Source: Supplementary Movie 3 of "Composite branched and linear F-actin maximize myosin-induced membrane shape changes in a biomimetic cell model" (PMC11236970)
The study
The authors build a cell-free model of the cell cortex by enclosing purified actin, skeletal muscle myosin II and actin nucleators in giant liposomes (lipid vesicles). They compare branched actin networks (Arp2/3), linear ones (mDia1) and mixtures, and ask how network architecture affects what myosin does to the actin and the membrane.

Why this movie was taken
It is an example of the branched-only condition, with 25 nM Arp2/3 and 1.5 µM His-VCA, an Arp2/3 activator anchored to the inside of the membrane so that actin assembles there. Myosin was held inactive by blebbistatin while the liposome was kept in the dark for over 10 min; 405 nm light, given at every frame, inactivates blebbistatin and so switches myosin on. The view is the mid-plane, by spinning-disk confocal. Left panel: membrane (fluorescent lipid); middle: actin (rhodamine-actin); right: overlay, membrane green, actin magenta. 21 frames, 6 s apart, printed clock 00:00 to 02:00 (min:s). Scale bar 10 µm.

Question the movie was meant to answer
Once myosin is switched on by light, what, if anything, happens to the actin and to the shape of the membrane in a liposome with a branched actin cortex?

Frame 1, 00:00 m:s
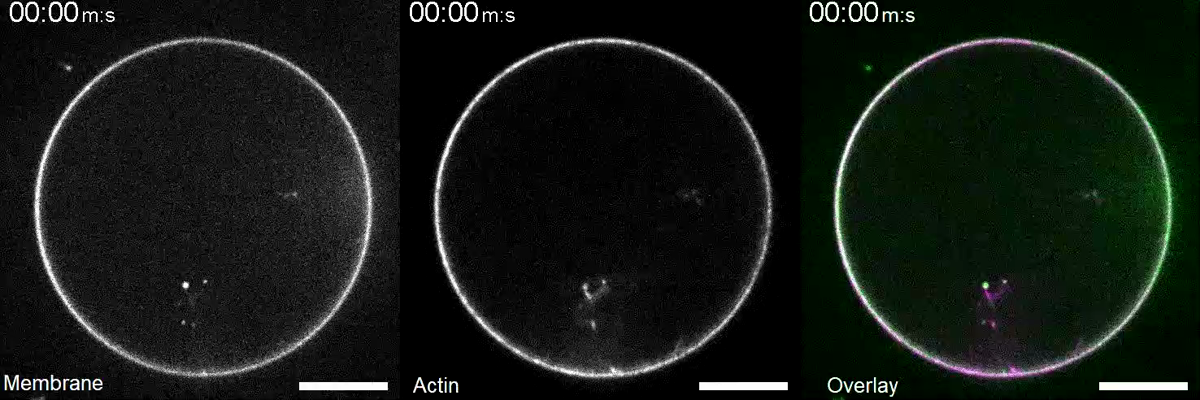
The liposome is a minimal cell cortex: a lipid bilayer about 38 µm across enclosing actin, Arp2/3 and skeletal muscle myosin II. His-VCA on the inner leaflet activates Arp2/3, which starts new filaments as branches from the sides of existing ones, so a dense, dendritic network should grow against the membrane. Myosin II assembles into bipolar filaments that pull actin filaments past one another. Blebbistatin holds its heads in a weakly binding state, and 405 nm light destroys that block. The experiment asks whether the released contraction stays within the actin, tears it from the membrane, or bends the bilayer through its VCA–Arp2/3 links.

At this first exposure the cortex looks mechanically at rest. Actin forms a thin, nearly continuous shell coinciding with the membrane, somewhat uneven in intensity but without obvious gaps or large clusters, and the interior is mostly dark, so membrane-anchored nucleation has worked. The smooth, circular outline shows no local force strong enough to deform the bilayer. A few actin tufts in the lumen sit with lipid spots, probably small internal vesicles carrying VCA and nucleating their own actin, and short actin wisps project inward from the lower cortex. Myosin is unlabelled, so its activity must be inferred from actin and membrane movement.

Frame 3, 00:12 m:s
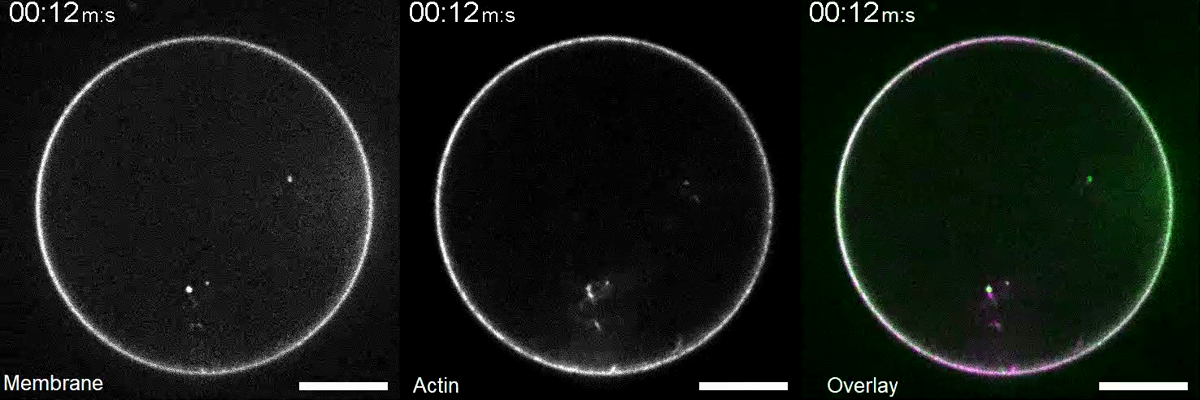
The cortex has not visibly contracted in the first 12 s of illumination. The actin shell stays continuous and pressed against the bilayer, with no gap, cluster or local thickening beyond its original unevenness, and the membrane remains circular with no dent or change in size. Either too little blebbistatin has been inactivated so far, or active myosin is building tension that the branched, membrane-anchored network still resists; without a myosin label the two cannot be separated.

The only rearrangement is in the lumen, where the smaller of the two tufts, a separate one about 9 µm from its nearest cortex, has become two faint points, and a compact lipid spot has appeared beside one of them. That is probably a vesicle moving through the focal plane, though local contraction is possible. The larger tuft and its lipid spots keep nearly the same arrangement, consistent with being held together by actin.

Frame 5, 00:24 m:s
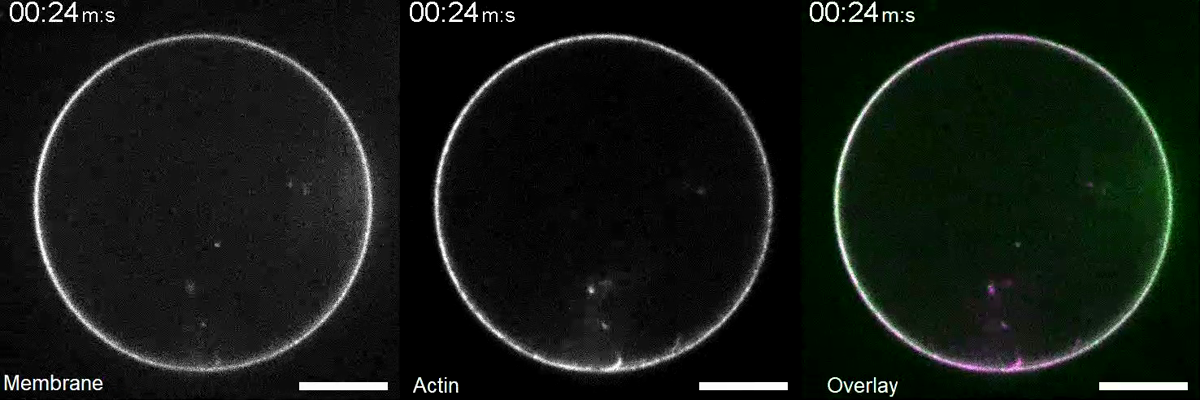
The cortex shows its first local change: along one arc, actin is gathering into a brighter patch and the outline starts to flatten. A wisp that was only a small stub at 00:12 brightens by 00:18 and by 00:24 is a hooked tuft reaching about 2 µm inward, with a brighter shell beside it. Newly active myosin pulling nearby branched actin together would produce this. New assembly is less likely to brighten one spot in seconds, but actin drifting into the focal plane remains possible. Elsewhere the shell stays continuous and on the membrane.

Beneath the tuft, membrane and actin shell together have moved inward by about 0.2 µm from the starting outline, too little to see as a dent but present in both signals. Myosin tension passed to the bilayer through its VCA–Arp2/3 links could do this; so could an outside contact or slackening of the membrane.

In the lumen, the bright lipid spot on the larger tuft has faded while its actin remains, and a fainter spot appears 5 to 6 µm away. Whether or not it is the same vesicle, diffusion could explain this, so the tuft holds its vesicles less firmly than their early arrangement suggested.

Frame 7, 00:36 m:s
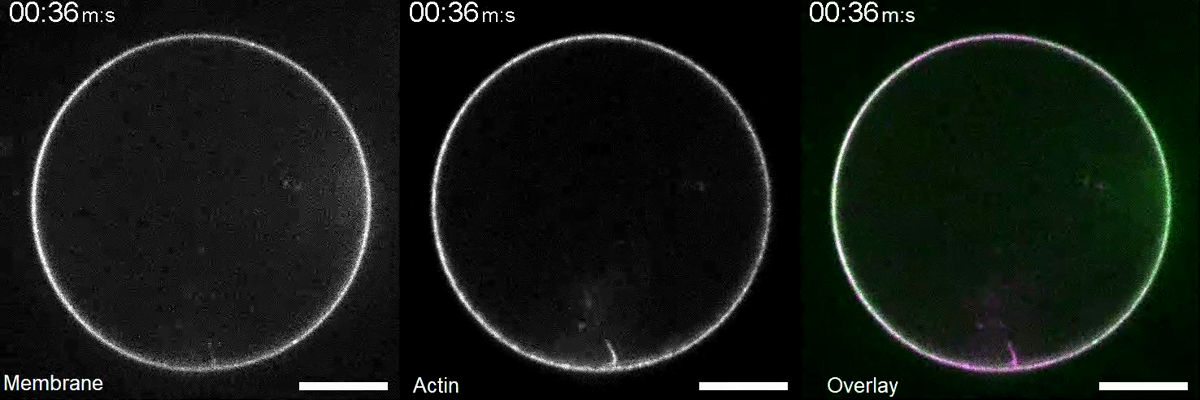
The actin tuft on the cortex has become a long strand while the membrane arc beneath it flattens further. Over two successive frames the hooked stub lengthens into a thin, curved strand 3 to 3.5 µm long, still rooted in the shell. The shell beside it has lost its extra brightness, which weakens the reading of a growing contractile patch. Myosin may be peeling a bundle off the cortex or pulling it toward the luminal actin, but a pre-existing strand swinging into the focal plane would look similar. A faint lipid signal follows the strand, so it may contain a membrane tubule or attached lipid, though bleed-through from actin could also produce it.

Around the root, an arc of bilayer roughly 20 µm wide now lies about 0.2 µm inside the circle set by the rest of the outline, with its actin still attached. Most of this shift came between 00:18 and 00:30, as the tuft grew. The match in time and place fits a pull on the membrane but does not prove it.

The larger luminal tuft has dimmed and blurred, and a second cortical wisp has disappeared. Both could be leaving the focal plane, so neither demonstrates contraction. Elsewhere the actin shell remains continuous and the bilayer circular: after 36 s, the branched cortex shows no global contraction or detachment.

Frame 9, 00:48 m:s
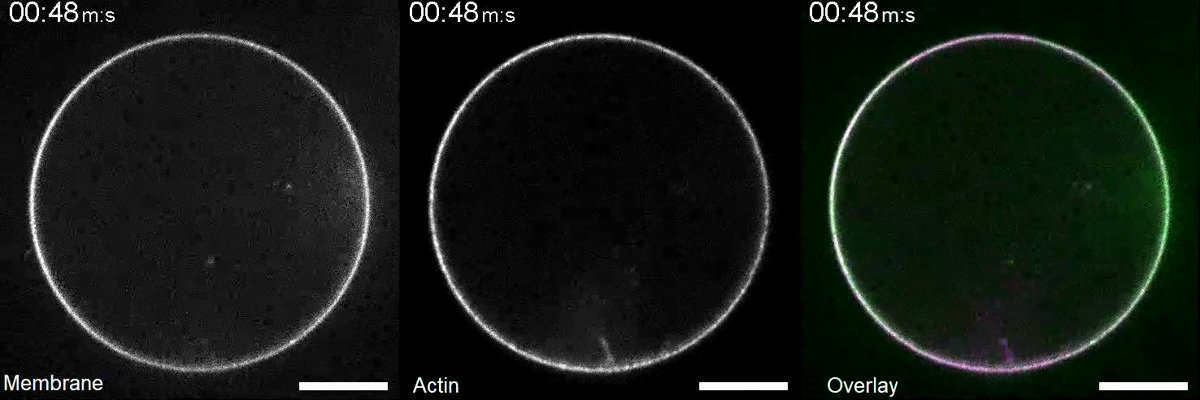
The cortical actin strand has stopped growing. It is much dimmer from 00:42, and at 00:48 it has about the same length as at 00:36, with a broader, possibly forked base still rooted in the shell. Sustained myosin pulling should have kept lengthening it or detached it, so a flexible bundle swinging through the focal plane now fits at least as well. The second wisp, lost at 00:36, is faintly back near its old place, which also favours movement through the plane. The lipid signal along the strand has gone while actin remains, which argues against a stable membrane tubule.

A diffuse actin haze now surrounds the strand where the luminal points were distinct, probably from the larger tuft lying above or below the plane. A lipid spot that brightens and fades in the lumen carries little actin, consistent with a drifting vesicle.

The flattened arc persists at about 0.2 µm although the strand has dimmed, so it does not depend on that bundle alone. The rest of the cortex remains continuous and circular, with no global contraction or detachment.

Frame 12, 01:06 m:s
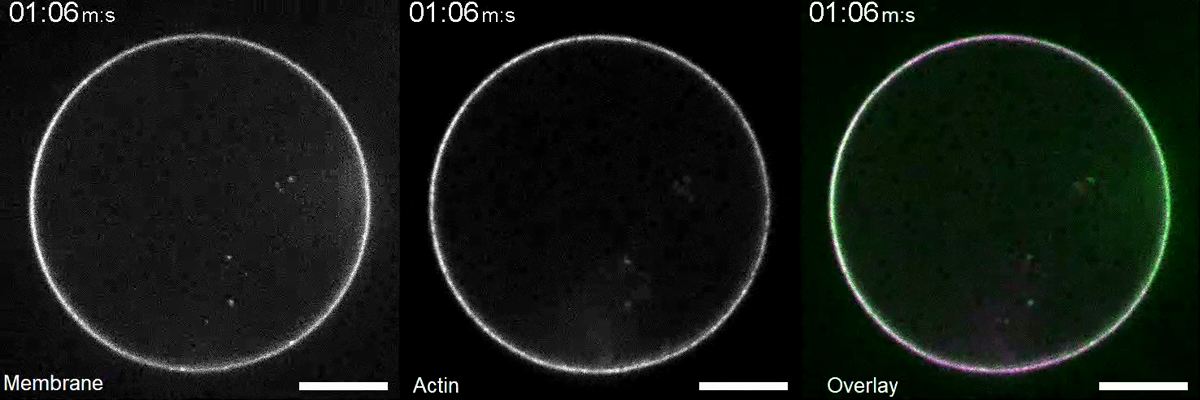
The cortical strand has left the focal plane without any sign that myosin tore it free or reeled it in. It is a faint streak by 00:54 and unrecognisable by 01:06, fading roughly in place within the surrounding haze. The shell at its root closes into a continuous line with no gap or bright cluster. A flexible bundle swinging out of plane fits best, though disassembly or severing cannot be excluded.

In the lumen, two lipid spots above the haze now carry matching actin points, one persisting from 00:54 and the second clear only at 01:06. This supports small internal vesicles bearing VCA and nucleating actin, and weakens my description of the nearby spot at 00:48 as a nearly actin-free vesicle. The smaller tuft of the opening frame is clear again with lipid spots around it, so its dimming at 00:48 was probably a focus effect. The larger tuft has not come back into view.

Over a minute into illumination, the cortex remains membrane-bound. The shallow flattening outlasts the strand and is slightly deeper, about 0.27 µm, while the rest of the outline stays circular and its diameter within 1% of the start.

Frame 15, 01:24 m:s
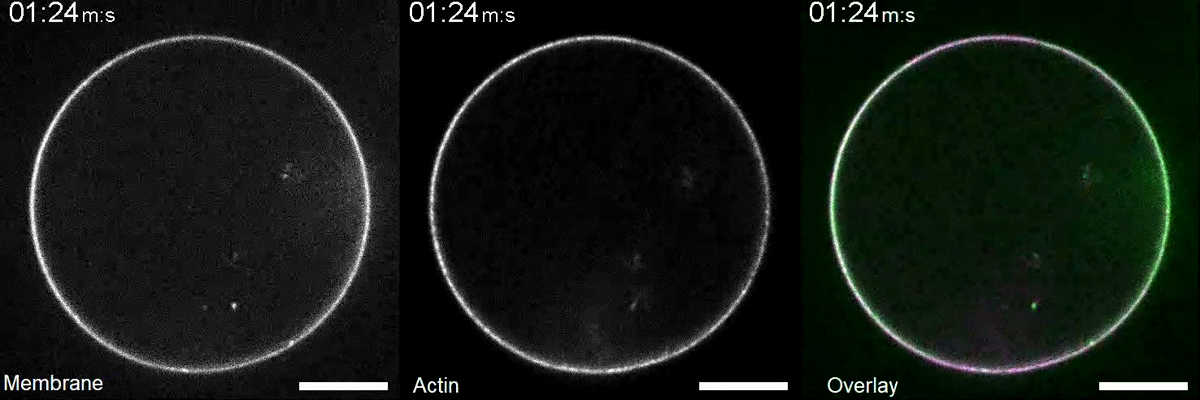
The cortex still shows no contraction after 84 s of illumination: no actin flow, cluster or detachment. The actin shell stays continuous and tight against the bilayer, including where the strand was rooted. Its uneven bright and dim stretches keep their places along the membrane, so actin is not sliding around the shell. The shallow flattened arc holds at about 0.26 µm and the rest of the outline stays circular. Dense branching and many VCA–Arp2/3 attachments may be preventing myosin's pull from building up, but too little active myosin at the cortex would look much the same.

Other movement is confined to the lumen. The lower lipid spots and their actin shift sideways by less than 1 µm, mostly between 01:12 and 01:18, and roughly together, so they are either linked by the faint actin around them or carried by the same flow. By 01:24 the lowest bright vesicle has a small wispy actin tuft beside it instead of a point, further support for actin-bearing vesicles. In the side tuft, the smaller one at the start, two lipid spots that were separate through 01:18 now lie close together. Myosin could have drawn them in, but a single step like this fits rotation or movement through the focal plane equally well.

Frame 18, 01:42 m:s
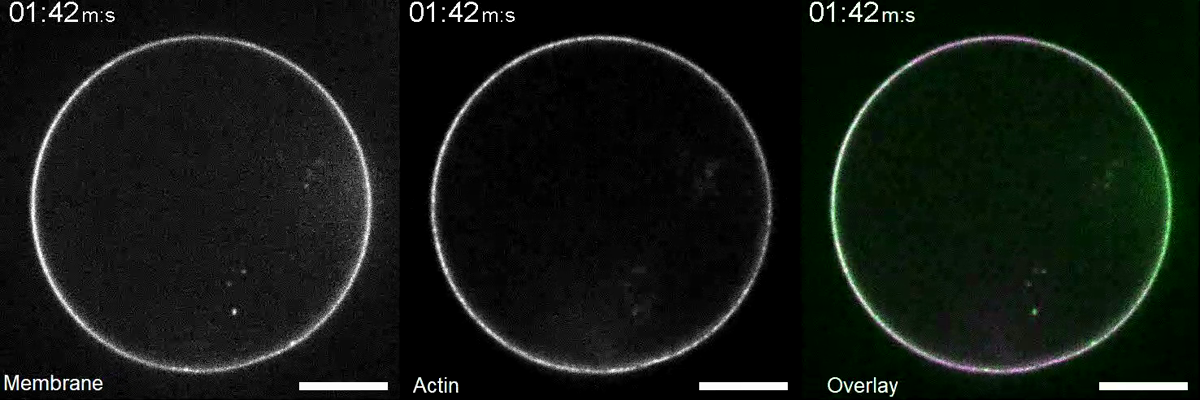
The membrane-bound cortex remains without contraction under light-released myosin. The actin shell is still continuous and tight against the bilayer, and the diameter stays within 1% of the start. The one shape change, the shallow flattened arc, is at its deepest so far, about 0.3 µm, and actin follows the bilayer there without a gap. Any myosin tension through 102 s is therefore small, balanced within the branched network, or barely reaching the membrane.

The side tuft in the lumen is on the move, travelling about 2 µm toward the nearest cortex, mostly after 01:30. It stays loose and patchy rather than condensing, no visible actin strand joins it to the shell, and the shell facing it neither thickens nor dents. Free diffusion or slow flow could carry it this far in 18 s, so towing by myosin is not needed. The lipid spots that lay close together at 01:24 do not stay paired, and a bright one appears beside the tuft only at 01:30; this weakens the idea that myosin drew them in.

Lower down, the brightest vesicle persists while its actin wisp becomes diffuse by 01:42, probably by tilting out of focus; disassembly is possible.

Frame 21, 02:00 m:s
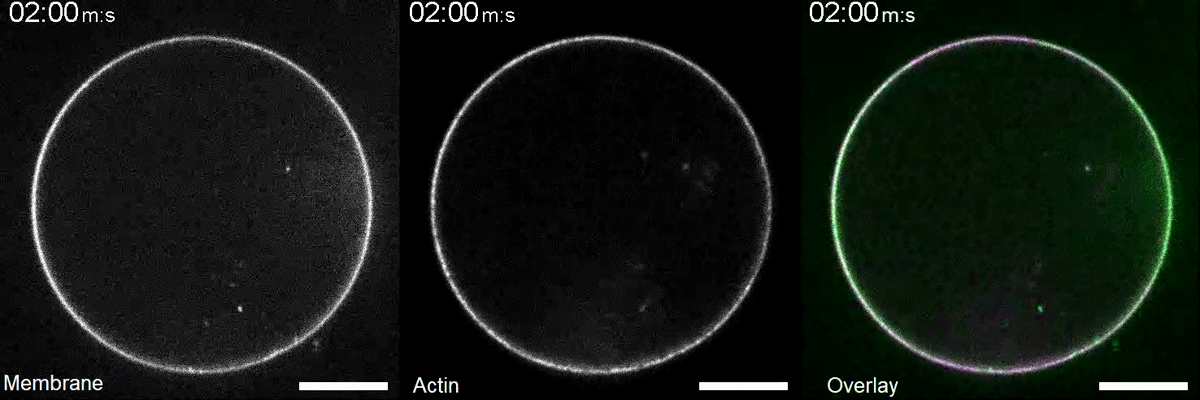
The branched cortex ends two minutes of illumination much as it began. The actin shell is still continuous and bound to the bilayer, its pattern of bright and dim stretches shifted by no more than about 0.5 µm, with no lasting cluster, flow or detachment. It has dimmed by about a fifth fairly evenly, probably by bleaching, though slow loss of actin is possible. The flattened arc remains, about 0.3 µm deep. In other membrane-bound networks, strong branching kept myosin from contracting actin or building measurable tension, even when 405 nm light released it from blebbistatin (PMC9669029). The same may hold here, but this movie alone cannot exclude too little active myosin at the cortex.

The luminal side tuft stops moving toward the cortex after 01:42, which favours drift over steady towing. It sharpens at 01:48, then fades to a haze by 02:00, while a lipid spot that appeared beside it at 01:48 gains a compact actin point. A second actin point farther inward has no clear lipid partner, so not every luminal cluster need sit on a vesicle. Rotation through the focal plane explains this as well as myosin compaction. Lower down, the brightest vesicle again carries a small actin point.

Lipid spots seen outside the liposome, touching the membrane at 01:48 and clear of it at 02:00, lack detectable actin. They are probably external vesicles, as the actin shell beside them shows no bulge or neck.

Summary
The liposome is a minimal cell cortex. His-VCA on the inner leaflet activates Arp2/3, which builds a branched actin shell against the bilayer, and 405 nm light frees myosin II from blebbistatin so that it can pull on filaments. From 00:00 to 02:00 the actin shell stayed thin, nearly continuous and membrane-bound, on a liposome about 38 µm across whose diameter changed by less than 1%.

The cortical changes were small and local. An actin wisp grew into a tuft by 00:24 and a strand 3 to 3.5 µm long by 00:36, stopped growing by 00:48 and was unrecognisable by 01:06. It left no gap or cluster, so a flexible bundle swinging through the focal plane fits at least as well as myosin pulling. From 00:18 to 00:30 the roughly 20 µm arc around its root flattened; it stayed about 0.2 to 0.3 µm inside the circle to the end. In the lumen, actin tufts and lipid spots moved in and out of focus. One tuft moved about 2 µm toward the cortex, mostly after 01:30, then stopped after 01:42; drift would explain this.

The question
After myosin was switched on, the branched cortex showed no contraction, lasting clustering, flow or detachment, and the membrane changed shape only by a flattening too shallow to see by eye. Comparing 00:00, 01:24 and 02:00 shows this best; 00:24 to 00:48 contain the only candidate contractile event, which is ambiguous and transient. In the same study's movies, linear cortices gather their actin into large clusters, and a mixed cortex visibly dents its membrane, so such responses are detectable in this kind of movie.

The movie clearly answers what happened in this liposome's mid-plane over two minutes, but only partly answers the broader question. Myosin is unlabelled, so a network that blocks or balances tension cannot be separated from too little active myosin. In other membrane-bound networks, branching kept myosin from contracting actin or building measurable tension (PMC9669029), which favours the network explanation. Slower responses and changes outside the plane would be missed, and one liposome cannot represent the condition.

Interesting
The shallow flattening may be a trace of myosin tension. It begins within 30 s, appears in lipid and actin alike, and the study's other branched liposome also loses roundness by just over 1% of its radius from about 00:24. A liposome that did not contract in the myosin titration, presumably the one without myosin, stays within about 0.3%. My confidence is low, because contact from outside or light-induced slackening of the membrane could do the same. A branched cortex without myosin under the same light would test this.

Luminal actin often accompanies lipid spots (00:00, 01:06, 02:00). Small internal vesicles probably carry VCA and nucleate their own actin, diverting some Arp2/3 and actin from the cortex. I am moderately confident, although some clusters lack lipid partners. Labelled VCA and z-stacks would test this, as would omitting VCA.

The actin shell is uneven and keeps its pattern in place to within about 0.5 µm from 00:00 to 02:00, so this cortex neither flows nor rotates much. Actin looks strong relative to lipid at the top and bottom of the shell, but the lipid is dim at both of these opposite poles, as polarised excitation of the dye would produce. Rotating the polarisation would test that, and bleaching a cortical patch would reveal turnover.

